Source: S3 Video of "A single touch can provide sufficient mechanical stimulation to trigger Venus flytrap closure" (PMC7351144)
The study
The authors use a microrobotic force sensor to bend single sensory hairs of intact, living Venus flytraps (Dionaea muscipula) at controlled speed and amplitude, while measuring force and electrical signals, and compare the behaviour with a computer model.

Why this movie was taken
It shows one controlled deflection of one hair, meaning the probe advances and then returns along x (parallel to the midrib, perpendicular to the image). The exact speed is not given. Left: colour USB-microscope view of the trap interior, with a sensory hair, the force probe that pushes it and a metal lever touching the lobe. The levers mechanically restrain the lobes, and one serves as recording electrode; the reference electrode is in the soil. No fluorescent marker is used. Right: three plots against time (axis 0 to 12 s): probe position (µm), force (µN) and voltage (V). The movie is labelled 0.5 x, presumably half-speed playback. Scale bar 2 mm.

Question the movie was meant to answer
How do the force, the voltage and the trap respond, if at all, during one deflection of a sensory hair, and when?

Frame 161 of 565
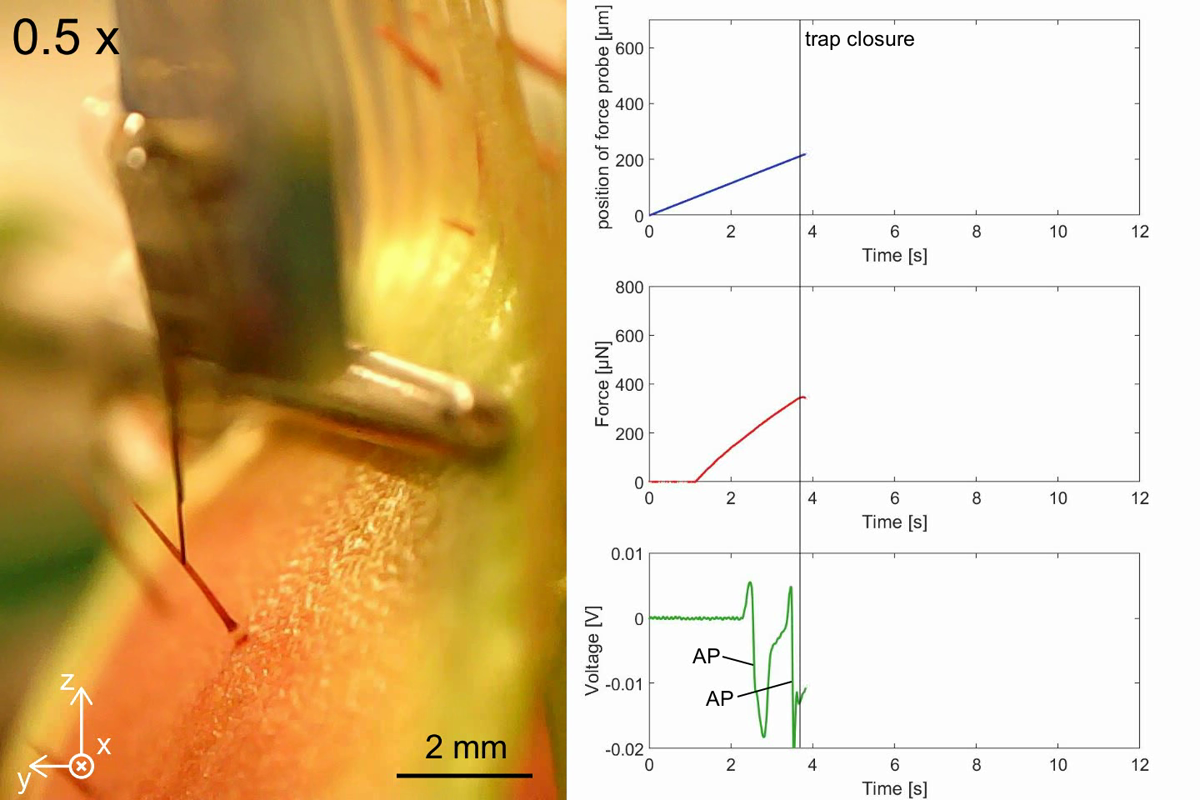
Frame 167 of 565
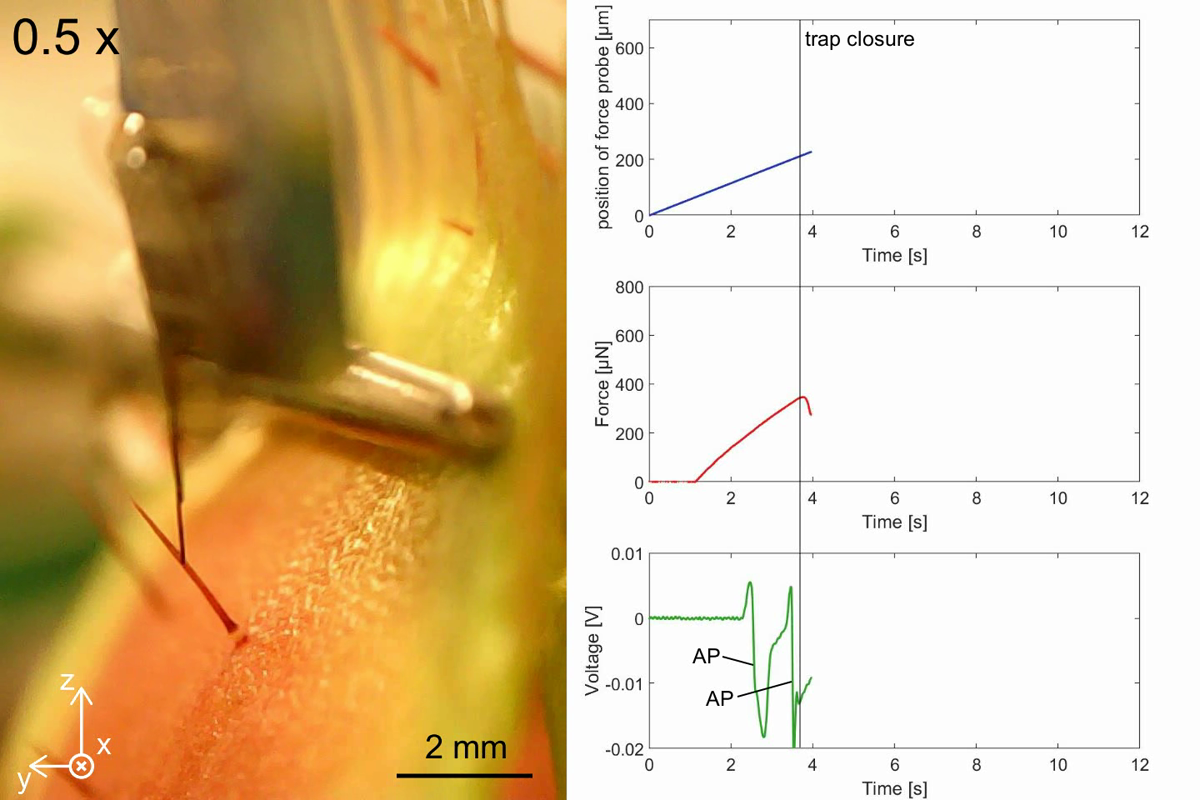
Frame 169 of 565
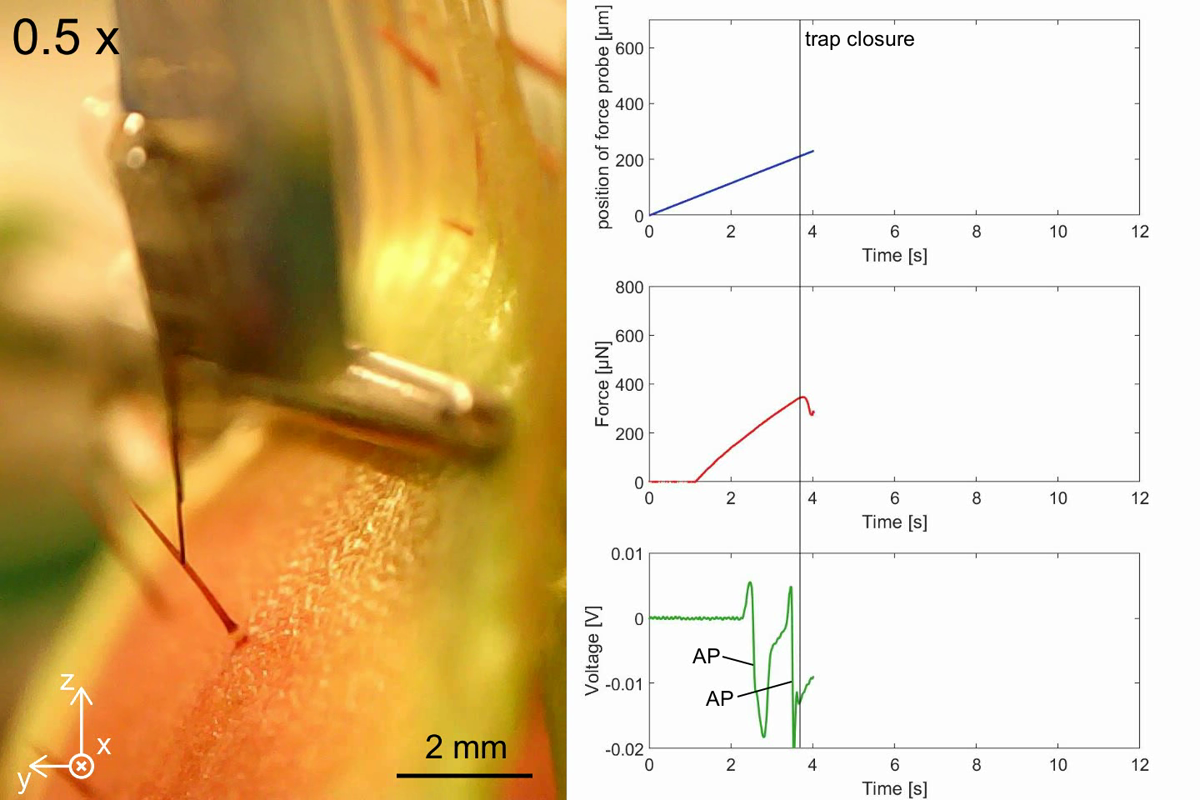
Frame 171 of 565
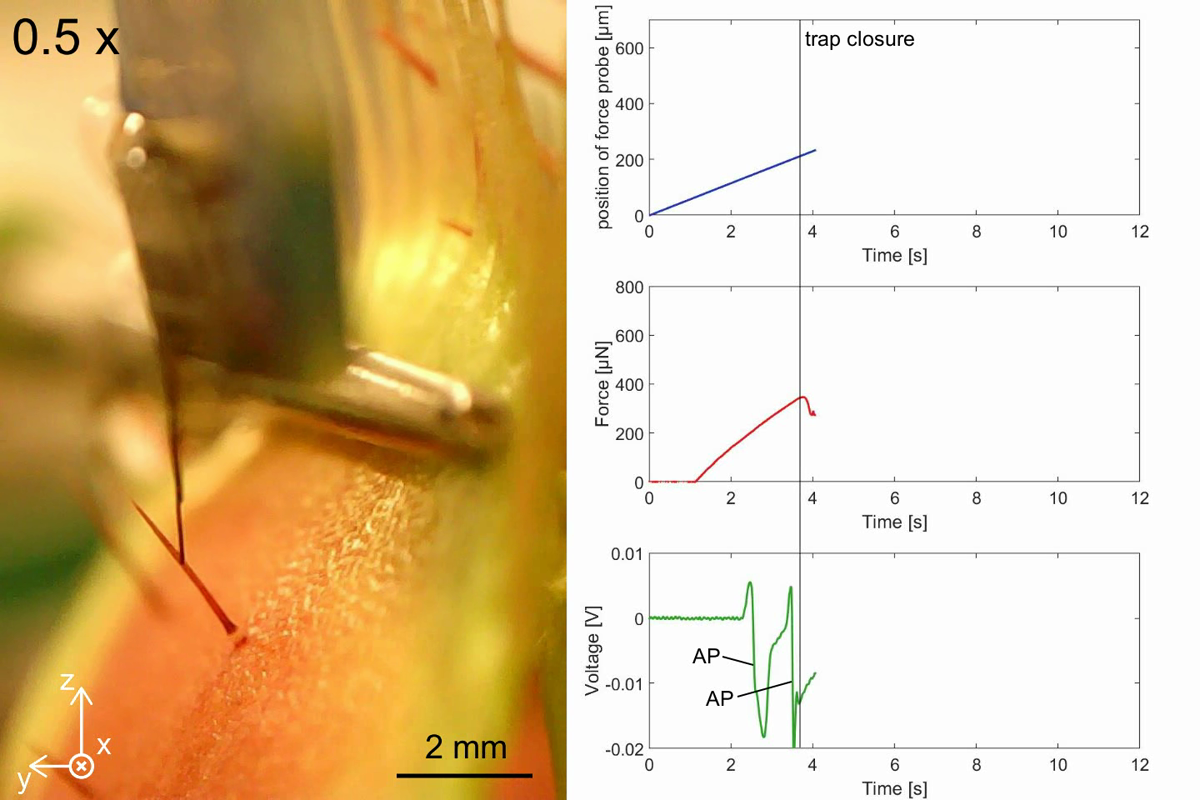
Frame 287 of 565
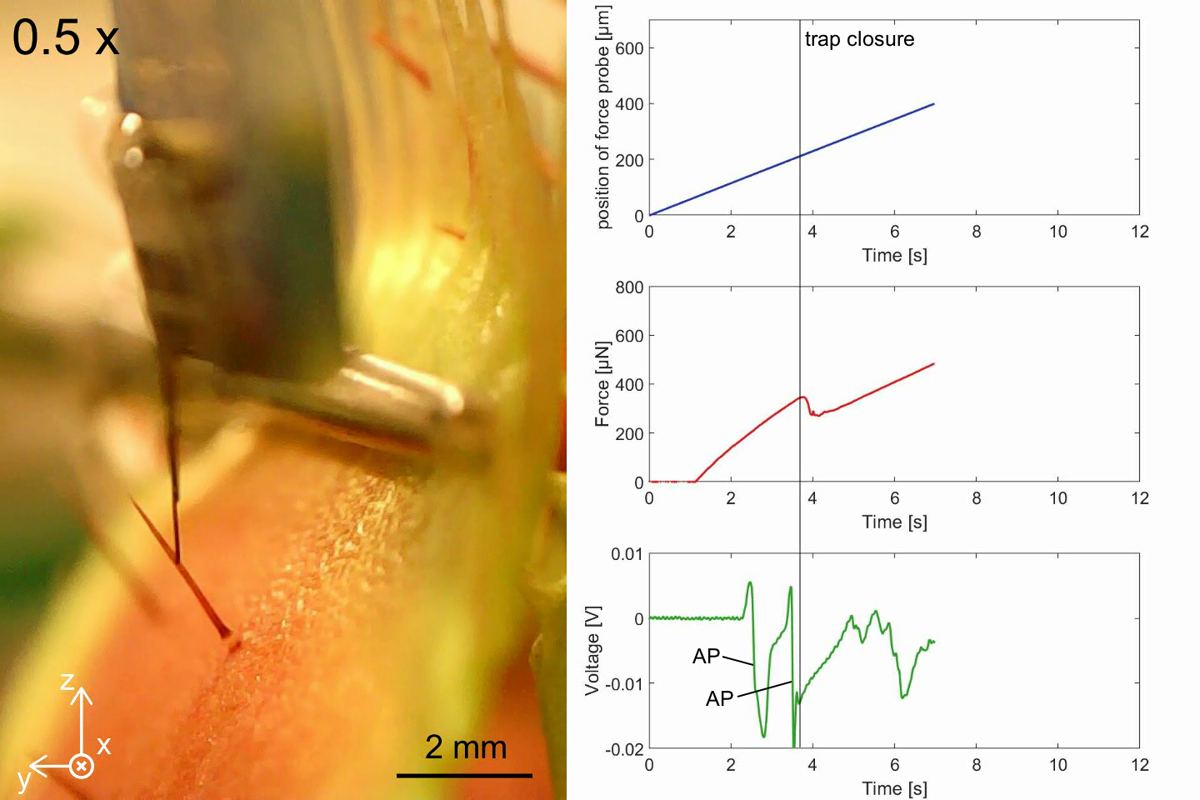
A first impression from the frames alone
Unlabelled voltage wobbles and a −12 mV dip appear around and after the load regains its pre-closure peak. Seen: voltage recovers to near zero by about 5 s, shows several small peaks about 0.4-0.6 s apart, then dips to −12 mV near 6.2 s. Force regains its earlier 350 µN maximum at about 5.3 s and is near 425 µN at the dip. Neither force nor lobe jerks then. Inference: closure may have unloaded the sensory cells and postponed a third, weaker action potential until the bend exceeded its earlier maximum; the wobbles might be failed or local events. Electrode creep on the moving lobe is a serious alternative.

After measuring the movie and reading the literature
Late voltage wobbles are labelled motion artefacts
After a Venus flytrap snaps against its restraining levers, the voltage from the lever electrode wobbles and dips to about -12 mV; the paper already plots this one recording and labels that stretch motion artefacts, and neither that label nor a delayed third action potential can be proved from a single electrode.

The decisive test, a second or intracellular electrode, is missing, and the one test of a motion artefact that the movie allows came out against it: voltage followed visible motion in 0 of 6 tracked regions. What follows is a judgement on one recording.

A Venus flytrap hair is pushed slowly, fires two action potentials, and the trap snaps against levers that hold its lobes. The gel-coupled tip of one lever is also the electrode. Is the irregular voltage that follows a postponed third action potential?

Seen: voltage recovers to zero at 4.92 s, wobbles by 2-4 mV, and dips to -12 mV at 6.21 s, against 0.03 mV baseline noise. Force peaks at 348 µN, falls to 273, regains its peak at 5.26 s and is about 426 at the dip, where it is smooth to 0.8 µN. No jerk accompanies the dip, but the lever still creeps at about 20 µm/s.

The delayed-firing idea fits poorly. Wobbling starts before the load regains its peak, and the main fall begins 0.6 s after. Both labelled action potentials have a 5-6 mV positive lead and fall at up to 130 and 181 mV/s; the dip has no lead and falls at 42. In its favour, the dip's outline matches the first action potential as well as the second does (r = 0.94), but so nearly do a minor wobble (0.88) and the probe slip (0.93). A simplified charge model stops firing after two if scaled by loading rate but not at constant speed, so it decides little.

The source paper covers the finding. Fig 4C shows this run, dashes the post-closure trace and labels the wobbles 'motion artifacts'; the legend excludes those data and the reply to reviewers repeats it. The movie omits the label. A smaller post-closure disturbance appears in 1 of 2 other movies, S1, with the hair unloaded and during the fastest movement; S2 has no voltage.

Against the artefact reading: in S3 the voltage is smooth during the fastest movement and wobbles as it slows, and lever shift against the lobe is then only about 8 µm. A change in gel contact would be invisible. A reviewer warned that levers can stimulate the excitable lobe, so a lever-induced response remains possible.

Verdict: observation confirmed, third-action-potential reading not supported though not excluded, already in the paper as an artefact, low interest.

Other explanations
RIVAL 1, third AP from the bent hair, delayed by unloading: about 12%. Its needed test (firing only past the old load peak, on a still lobe) cannot be run here. FOR: first-AP template fits the dip with r = 0.94 at 0.47 of its size; the paper's model allows extra APs with continued bending. AGAINST: the match also reaches 0.88 at the minor wobble near 7.1 s and 0.93 at the probe-slip step, so 2 of the 3 later matches are not clear APs; slow fall, no positive lead; wobbles begin at 4.92 s, before the load regains its peak at 5.26 s; the main fall starts 0.6 s after that, near 400 µN. A simplified version of the paper's charge model with my own force scaling fires at 2.27 and 3.32 s and not again; at constant speed it fires about every 1.05 s. Illustrative only, since the result depends on my scaling.
RIVAL 2, a true AP or local response in lobe tissue rubbed by the lever: about 15%. FOR: a reviewer warned that the inner lobe is excitable and small trap movements against the levers can stimulate it and give complex artefacts. AGAINST: slow form. Not testable with one electrode.
RIVAL 3, plotting or video fault: under 3%; the same trace is in Fig 4C.

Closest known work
Nearest: PMC7351144 (opened, source paper): the same trace and wobbles, labelled motion artefacts. Left as new: only the untested possibility that one dip is a real response.
PMC8595191 (opened at keyword passages): same group; APs seen only during hair motion, and response depends on bending rate; post-closure unloading not treated in those passages.
PMC8857258 (opened at keyword passages): surface and intracellular recordings with traps fixed in a chamber; no post-closure wobble described there.
PMC11538643 (opened at keyword passages): hair biomechanics; nothing on this.
PMC13353776 (opened at keyword passages): trap signals after petiole wounding; thermal artefact only.
PMC7795956 and PMC7725304: search results only.

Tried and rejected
1) AP template over the whole trace: five good matches to AP 1 (r at least 0.88), namely AP 1 itself, AP 2, the dip, the 7.1 s wobble and the slip; not diagnostic, and partly against the artefact reading. 2) Locking voltage to motion in six regions: no correlation, which is against a simple motion artefact, though gel contact is not visible. 3) Force jerks at the dip: none. 4) Simplified charge model: no third AP with force scaling, repeated APs at constant speed; depends on my scaling, so not decisive. 5) First tracking script failed on a library argument, rewritten. 6) My first draft gave about 3 px of lever shift against lobe texture; that included the snap itself. Between 4.9 and 6.2 s it is about 0.5 px.

